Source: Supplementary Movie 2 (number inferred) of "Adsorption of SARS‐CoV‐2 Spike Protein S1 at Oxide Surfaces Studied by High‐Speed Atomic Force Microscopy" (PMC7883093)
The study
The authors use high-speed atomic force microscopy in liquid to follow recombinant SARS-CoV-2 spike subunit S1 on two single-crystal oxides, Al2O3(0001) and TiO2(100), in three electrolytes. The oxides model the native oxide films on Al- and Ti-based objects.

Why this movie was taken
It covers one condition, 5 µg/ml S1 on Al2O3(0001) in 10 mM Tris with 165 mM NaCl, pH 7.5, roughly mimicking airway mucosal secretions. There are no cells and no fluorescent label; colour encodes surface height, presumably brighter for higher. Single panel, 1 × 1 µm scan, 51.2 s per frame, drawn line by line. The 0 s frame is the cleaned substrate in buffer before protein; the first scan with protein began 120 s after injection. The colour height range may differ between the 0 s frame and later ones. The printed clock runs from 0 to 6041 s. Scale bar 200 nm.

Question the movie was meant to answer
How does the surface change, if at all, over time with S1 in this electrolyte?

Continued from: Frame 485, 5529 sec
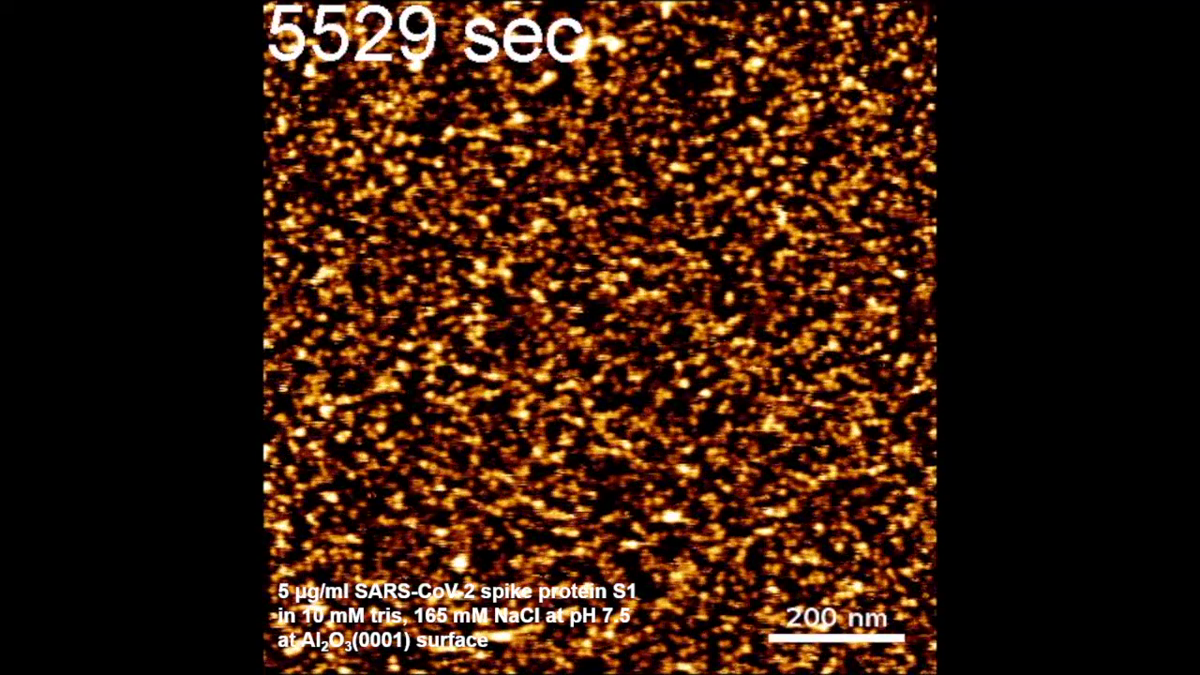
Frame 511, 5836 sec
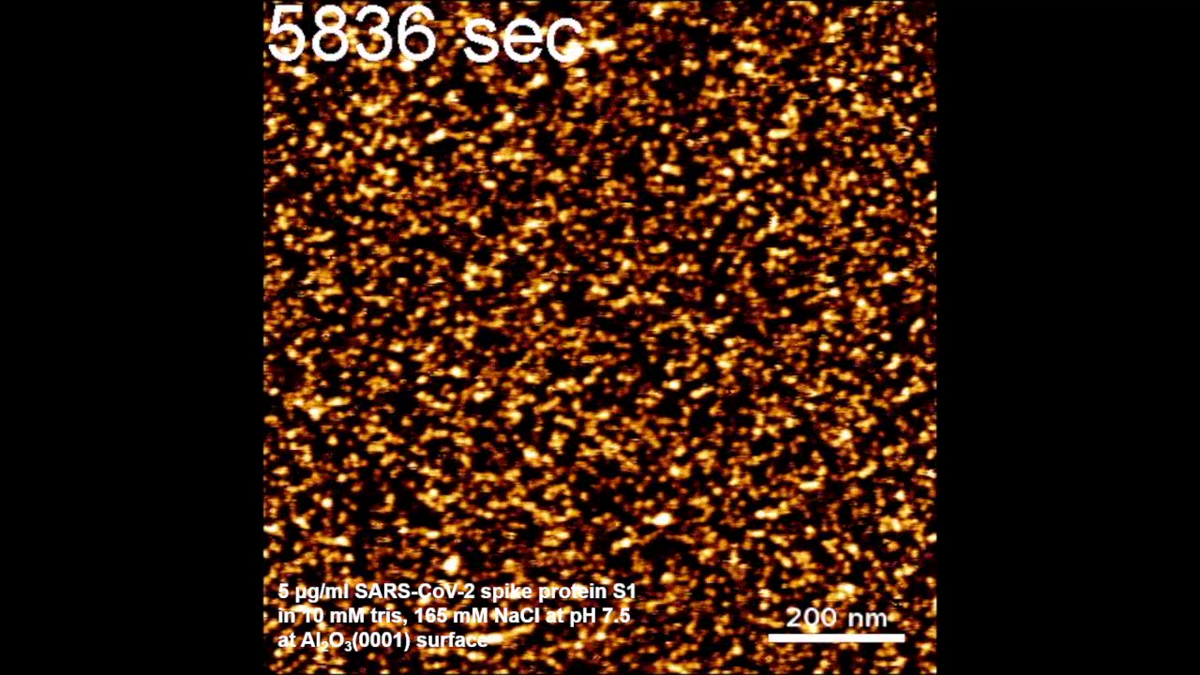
The S1 layer remains on its plateau: coverage changes no more than scan-to-scan flicker, and bare oxide still shows between chains. The field-wide drawing-out along the scan direction eases at 5580 s but only in part: milder elongation returns and is still present at 5836 s. A stretch that rises and falls across the whole field at once still points to tip contact or drag rather than S1 assembling into rows, so particle outlines here are an unsafe guide to S1 shape or contacts.

Anchored material persists through these changes. The bottom-centre clump and a second tall one to its lower left stay in every scan. The small lower-left particle also remains, though it turns ragged at 5734 s, so it is held but can probably rock or shift under the tip. Above it, the spot left when a broad patch contracted carries a side lobe from about 5683 s onward, probably from nearby S1 shifting in or new S1 landing. A wider gap near the lower-left particle at 5836 s may mark local loss, but one scan cannot show that it lasts.

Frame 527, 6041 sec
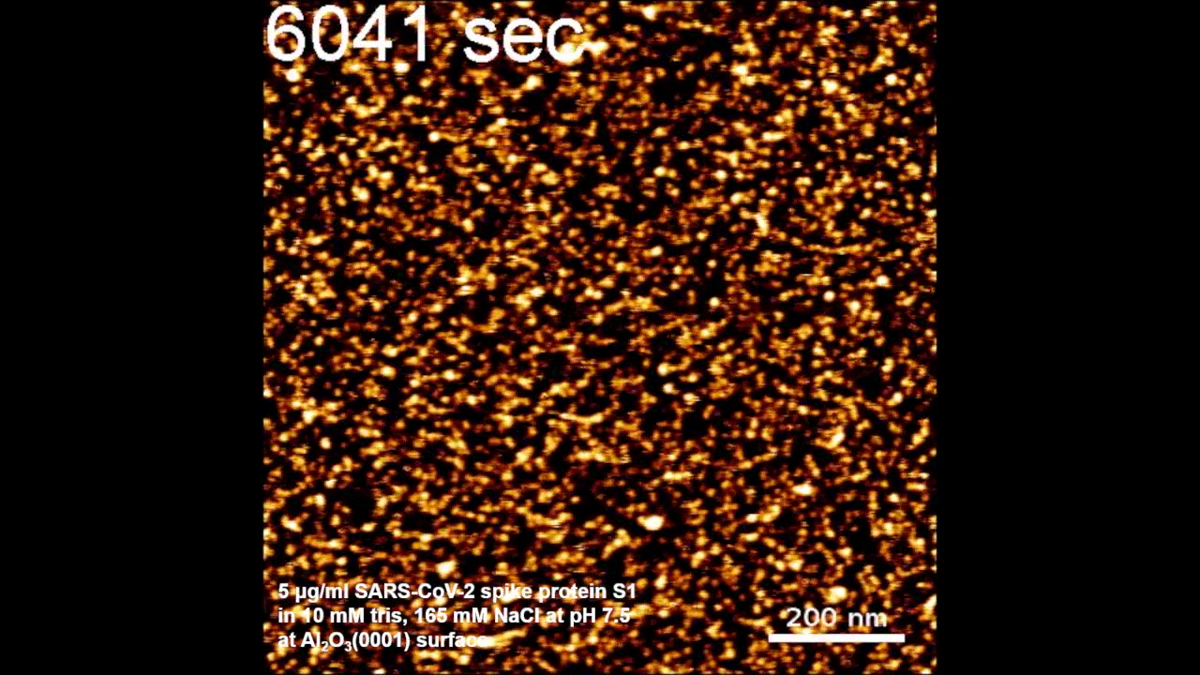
The S1 layer ends the recording on its plateau: coverage changes no more than scan-to-scan flicker, and the oxide remains exposed between chains. The bottom-centre clump, its tall lower-left neighbour and a bracket-shaped group left of centre persist in every scan. Followed back through the drift, the bottom-centre clump is the one that arrived by 2662 s and its neighbour has been present since about 1024 s, so both have stayed bound for roughly one hour or more. The gap beside the small lower-left particle is still visible at 6041 s, which makes local loss without full replacement more likely there. A ragged particle in the upper right becomes fuller by 5990 s and stays so, probably by gaining or reorienting S1. A thin line near the centre at 6041 s nearly follows the scan direction and is probably dragged material.

Overall, S1 changes this surface by dispersed adsorption, fast until about 2000 s and slow until about 3200 s, followed by about 2800 s in which a mostly retained layer shows balanced local gain, loss and shuffling. Crowding, unsuitable sites and tip disturbance probably combine to stop net uptake short of a continuous film; the movie cannot separate their shares.

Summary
Free S1, without S2 or a membrane, diffuses to hydrated alumina and sticks through its own residues and glycans. S1 should be positive and c-plane alumina negative at pH 7.5 (PMC10460073, PMC4084798), but 165 mM NaCl screens charge beyond about 1 nm, so binding probably relies mainly on short-range contacts. The bare oxide at 0 s carries only a few dozen loose residues. The first protein scan already shows several hundred particles per µm², presumably mostly S1. Uptake then nearly paused from about 150 to 560 s, quickened from about 600 s and continued by dispersed attachment, fast until about 2000 s and slowly until about 3200 s. Coverage was then flat to 6041 s, with particles over roughly 30% of the imaged area.

Most of the layer was retained: about 95% of tall-particle sites were still occupied ten minutes later, against about 60% expected by chance in so crowded a field. Around them, some particles appeared, vanished, lost height or shuffled, with gains and losses equal after about 3200 s. Larger clumps arrived abruptly, such as the 65 nm aggregate at 1280 s, but did not act as growth centres.

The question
Yes, the surface changes: S1 adsorbs as a dispersed, submonolayer network, then holds near constant coverage with limited local turnover. The movie answers this clearly for the overall course. The 0 s frame shows nearly bare oxide, scans from 51 to about 3200 s show filling, and 3481, 4761 and 6041 s show similar coverage with gaps still open. Height scaling alone cannot explain it, because particle number rises until about 2500 s; the later slow rise is in area only, so it is less certain.

It answers only partly why uptake stops. Exchange, tip removal and rocking look alike at 51 s per scan, and tip broadening distorts coverage. Companion movies on the same oxide suggest a role for salt: in Tris alone, coverage is about 20% in the first protein scan, with 45 mM salt about 9%, here about 3%, yet all approach roughly 30–35%. Salt thus seems to slow filling more than it changes the end state, as screened attraction would, but each condition is a single field.

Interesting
1. S1 uptake pauses, then accelerates from about 600 s. Adsorbed S1 might help later arrivals bind, or mixing or tip force may have changed. The acceleration is fairly certain, its cause is not. Repeat with controlled flow, and compare with a quartz crystal microbalance, which has no scanning tip.

2. Oxide gaps wide enough for several S1 molecules persist. One opened at about 4100–4200 s by local loss, stayed 40–50 nm wide for about 20 minutes, and was partly covered again at 5376 s. Poor sites or tip clearing could explain this. I am confident that gaps persist but unsure why. Image previously unscanned areas, vary force, rinse with buffer, and measure exchange using labelled S1.

3. Retention is strong but uneven. Two tall clumps near the bottom can be followed, allowing for drift, from about 1024 s and 2662 s to the end, while one of a pair that landed at 3532 s is lost by 5376 s. Tall clumps might be preformed oligomers with more contacts, or unfolded S1. Uneven retention is fairly certain, the clumps' identity is unknown. Check the stock by mass photometry, remove aggregates, and probe clumps with ACE2 or conformation-specific antibodies.

